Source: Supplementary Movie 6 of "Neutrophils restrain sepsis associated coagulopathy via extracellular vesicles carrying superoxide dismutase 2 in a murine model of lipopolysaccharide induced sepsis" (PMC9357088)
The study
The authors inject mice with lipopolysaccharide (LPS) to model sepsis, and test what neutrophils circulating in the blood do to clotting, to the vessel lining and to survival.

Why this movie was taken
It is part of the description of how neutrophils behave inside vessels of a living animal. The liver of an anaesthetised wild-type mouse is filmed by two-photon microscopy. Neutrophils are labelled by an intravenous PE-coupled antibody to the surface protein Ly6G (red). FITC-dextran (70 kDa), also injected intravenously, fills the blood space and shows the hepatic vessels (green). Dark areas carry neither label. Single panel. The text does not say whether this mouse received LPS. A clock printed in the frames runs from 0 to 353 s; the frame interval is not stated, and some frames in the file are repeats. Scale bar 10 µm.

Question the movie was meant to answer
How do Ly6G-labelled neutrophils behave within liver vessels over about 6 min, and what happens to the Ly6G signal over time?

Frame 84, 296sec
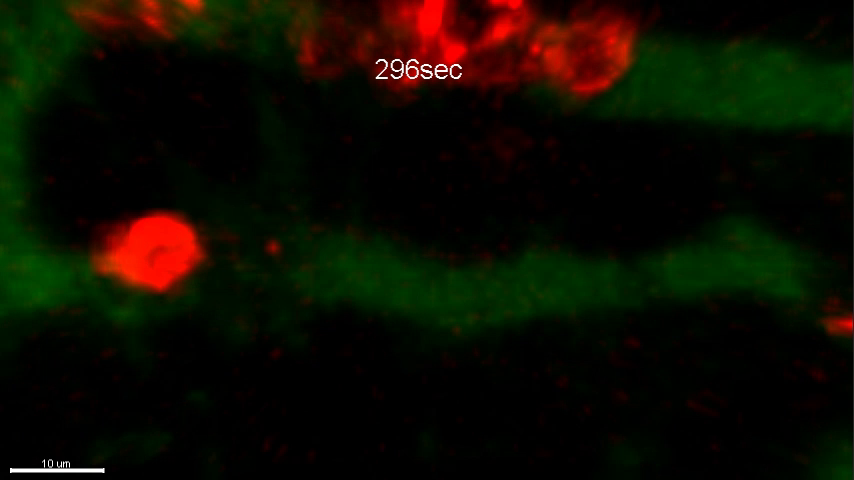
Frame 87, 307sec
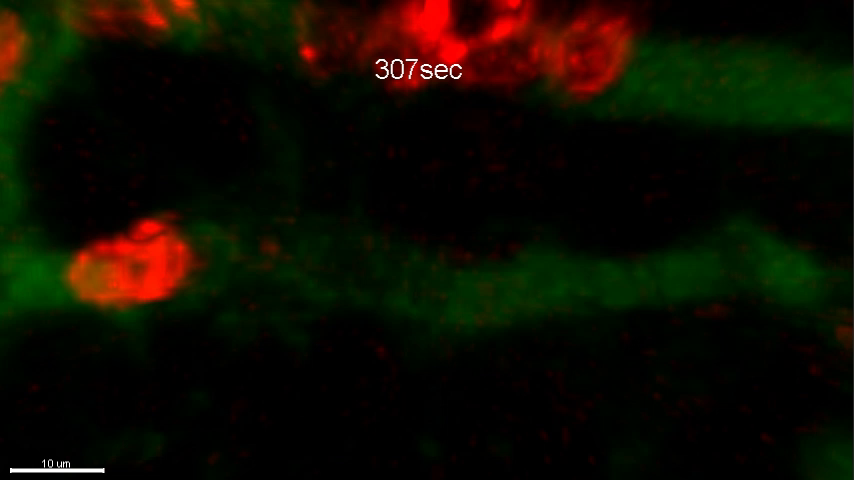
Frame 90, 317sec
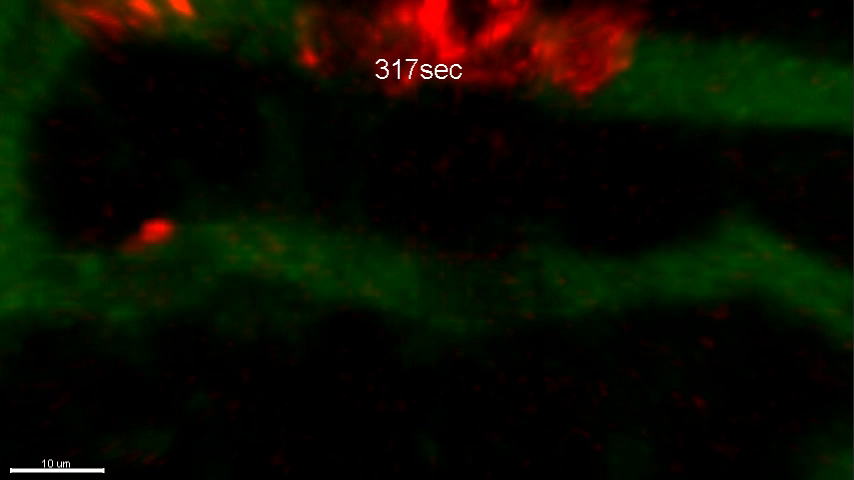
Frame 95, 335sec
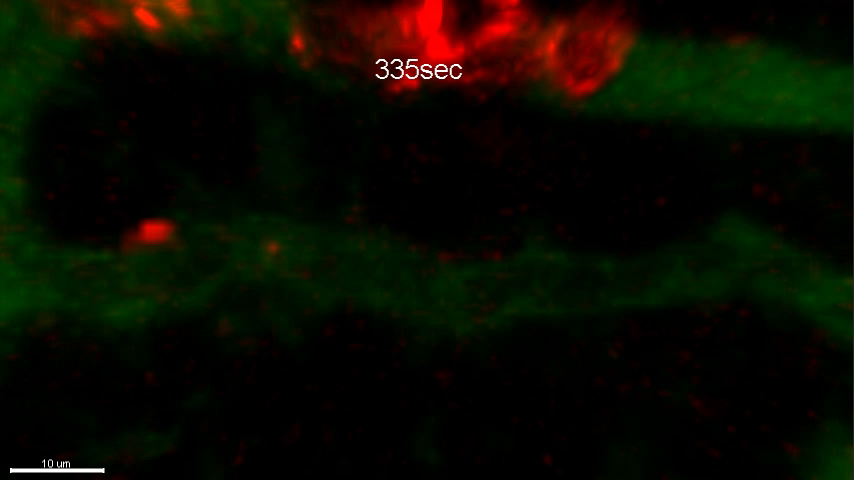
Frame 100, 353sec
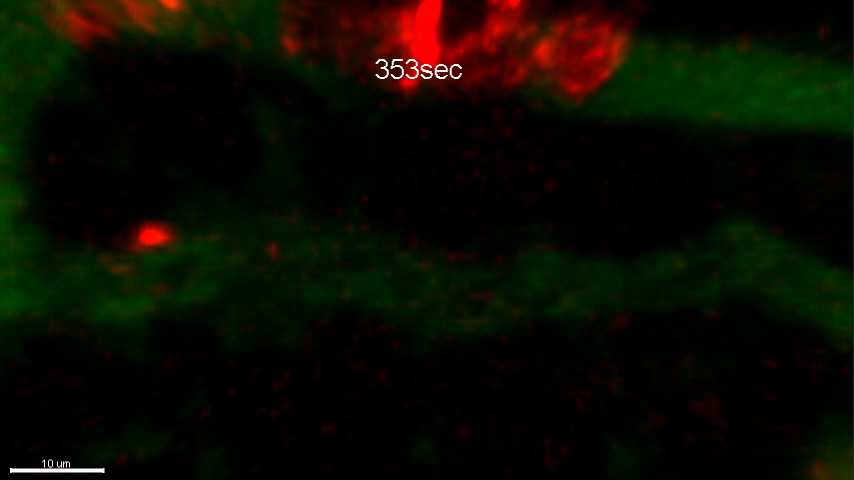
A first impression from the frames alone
A Ly6G cap separated from a visiting neutrophil by a dark cleft outlasts the cell, in the place where an older deposit lay. At 307 s the cap is separate from the cell body. At 317 s the body is gone and the cap remains with a tail pointing toward the connecting vessel; by 353 s it is compact and bright. Before the visit (239 s) the deposit was a small, dim streak. The deposit may have gained membrane from a second neutrophil, which would mean that remnants grow by repeated contact. That is inference, because the far deposit also varied in brightness earlier (it was bright at 203 s) and may simply have survived.

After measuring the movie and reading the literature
Neutrophil scrap outlives a visit and looks brighter
In one movie, a small piece of neutrophil surface label stuck at a liver-vessel corner outlasted two passing neutrophils and looked about twice as bright after the second but not clearly after the first, so whether visitors add material is untested.

What would settle the cause is missing: one label colour, no z-stack, a processed and partly saturated movie, one deposit. The claim kept is therefore narrow: one Ly6G-positive remnant was still at its place after 2 of 2 neutrophil visits, and was clearly brighter after 1 of 2.

Neutrophils crawling through liver vessels leave pieces of themselves on the wall. This remnant lies at a sinusoid corner from the first frame, joined by a faint thread to the tail of a neutrophil moving away. A first visitor covers it at 96-107 s. A second, brighter one arrives at 250 s beside the still visible deposit, sits on it, and draws off at 307 s; at 317 s the cell is gone and the cap remains. The dark cleft at 307 s is about one image grain wide, and the cell has equally deep dips inside, so the evidence for a separate object is the cap's survival.

After the second visit the summed signal is 172±18k (n=5) against 93±18k before (n=14, maximum 124k), and none of 16 earlier five-image runs averaged above 103k. It survives haze correction. Other spots and the top cell cluster did not brighten, and the vessel edge at the corner did not move between those periods. The first reader's refutation test, a return to the earlier range, is thus not met.

Several measurements speak against growth by contact. The first visit changed the five-image mean by only 9k (p=0.55). Looser comparisons do show a higher signal after it, but this disappears when a trend is allowed. Objects at the upper left brightened 2.6-fold from before the second visit, the red background rose, and the deposit went on brightening for 36 s with no cell on it. A smooth curve without a step fits about as well.

The source paper reports vesicle release and clustering along the wall; Fig. 5b crops out this corner and stops at 229 s. The nearest paper opened, PMC10897202, describes wall-held neutrophil vesicles and aggregates in liver sinusoids, interacting with neutrophils, and cites their uptake by other neutrophils, which is the opposite outcome. What remains new is a single remnant that outlasted visits and brightened once.

I judge survival about 85% likely and added material from the second visitor about 45%, with refocusing or reshaping about 40%. Two neutrophil colours and an unsaturated z-stack would decide.

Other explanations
1. Axial shift, local tissue movement or reshaping of an unchanged remnant (about 40%). For: upper-left objects brightened from before the visit, the rise went on for 36 s without contact, earlier images fluctuate by 19-27%. Against: other spots did not brighten and the corner's vessel edge stayed put between 118-239 s and 317-353 s. Test: z-stack; not available.
2. The old deposit was removed and replaced, or the object is a piece still tethered to the departed visitor (about 10%). For: hidden for about 30 s. Against: same position and two-part shape as before.
3. Global gain or display change (under 5%). Against: stable or dimming objects. The red background rose slightly, but haze correction leaves the rise.
4. Label held by a resident cell such as a Kupffer cell or endothelium (about 10%, overlaps the others): no marker, untested.
5. The cleft is internal cell texture: possible for the cleft (one grain wide, equal dips elsewhere), not for the cap, which remains when the body has gone.

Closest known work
Nearest: PMC10897202 (opened). Intravital liver imaging of neutrophil EVs: released in real time, mostly stationary on endothelium, aggregates above 3 µm, 'nEVs interacted with neutrophils', and it cites earlier work for uptake of sinusoid-adhering EVs by other neutrophils. Same: wall-held Ly6G remnants met by other neutrophils. Differs: no statement found of one deposit surviving a visit or gaining signal; the known outcome of such meetings is uptake, the opposite direction. PMC9357088 (source, opened): release only. PMC11251984 (opened by keyword): neutrophil migrasomes in liver vessels, more after LPS; no repeat contact in passages read. PMC10431918 (opened by keyword): uropod detachment. PMC9326535 (search opening only): label stripping by liver endothelium. Left as new: only one deposit that outlasted two visits and was brighter after one.

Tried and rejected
First measuring box lay below the deposit; redone. Step model as proof: rejected, the no-step curve fits about as well. Global gain: rejected. Tail as a sign of the visitor: rejected, it predates the visit. Cleft as proof of separation: weak. Creep of the deposit along the wall: rejected for 0-239 s, because the vessel edge moved down by a similar amount (y 233 to 252) as the deposit (206 to 227). Growth over the first visit: the aligned cap measure is higher at 118-239 s (63k) than at 0-89 s (37k, p=0.0006) and the box sum is 72 against 93k (p=0.013), but the five images on either side differ by only 9k and a step vanishes once a trend is allowed (3±16k), so no step is claimed. Movie 7 as noise control: largest red blob CV 7%, one other 11%, smaller or moving ones far more; no visiting cell.

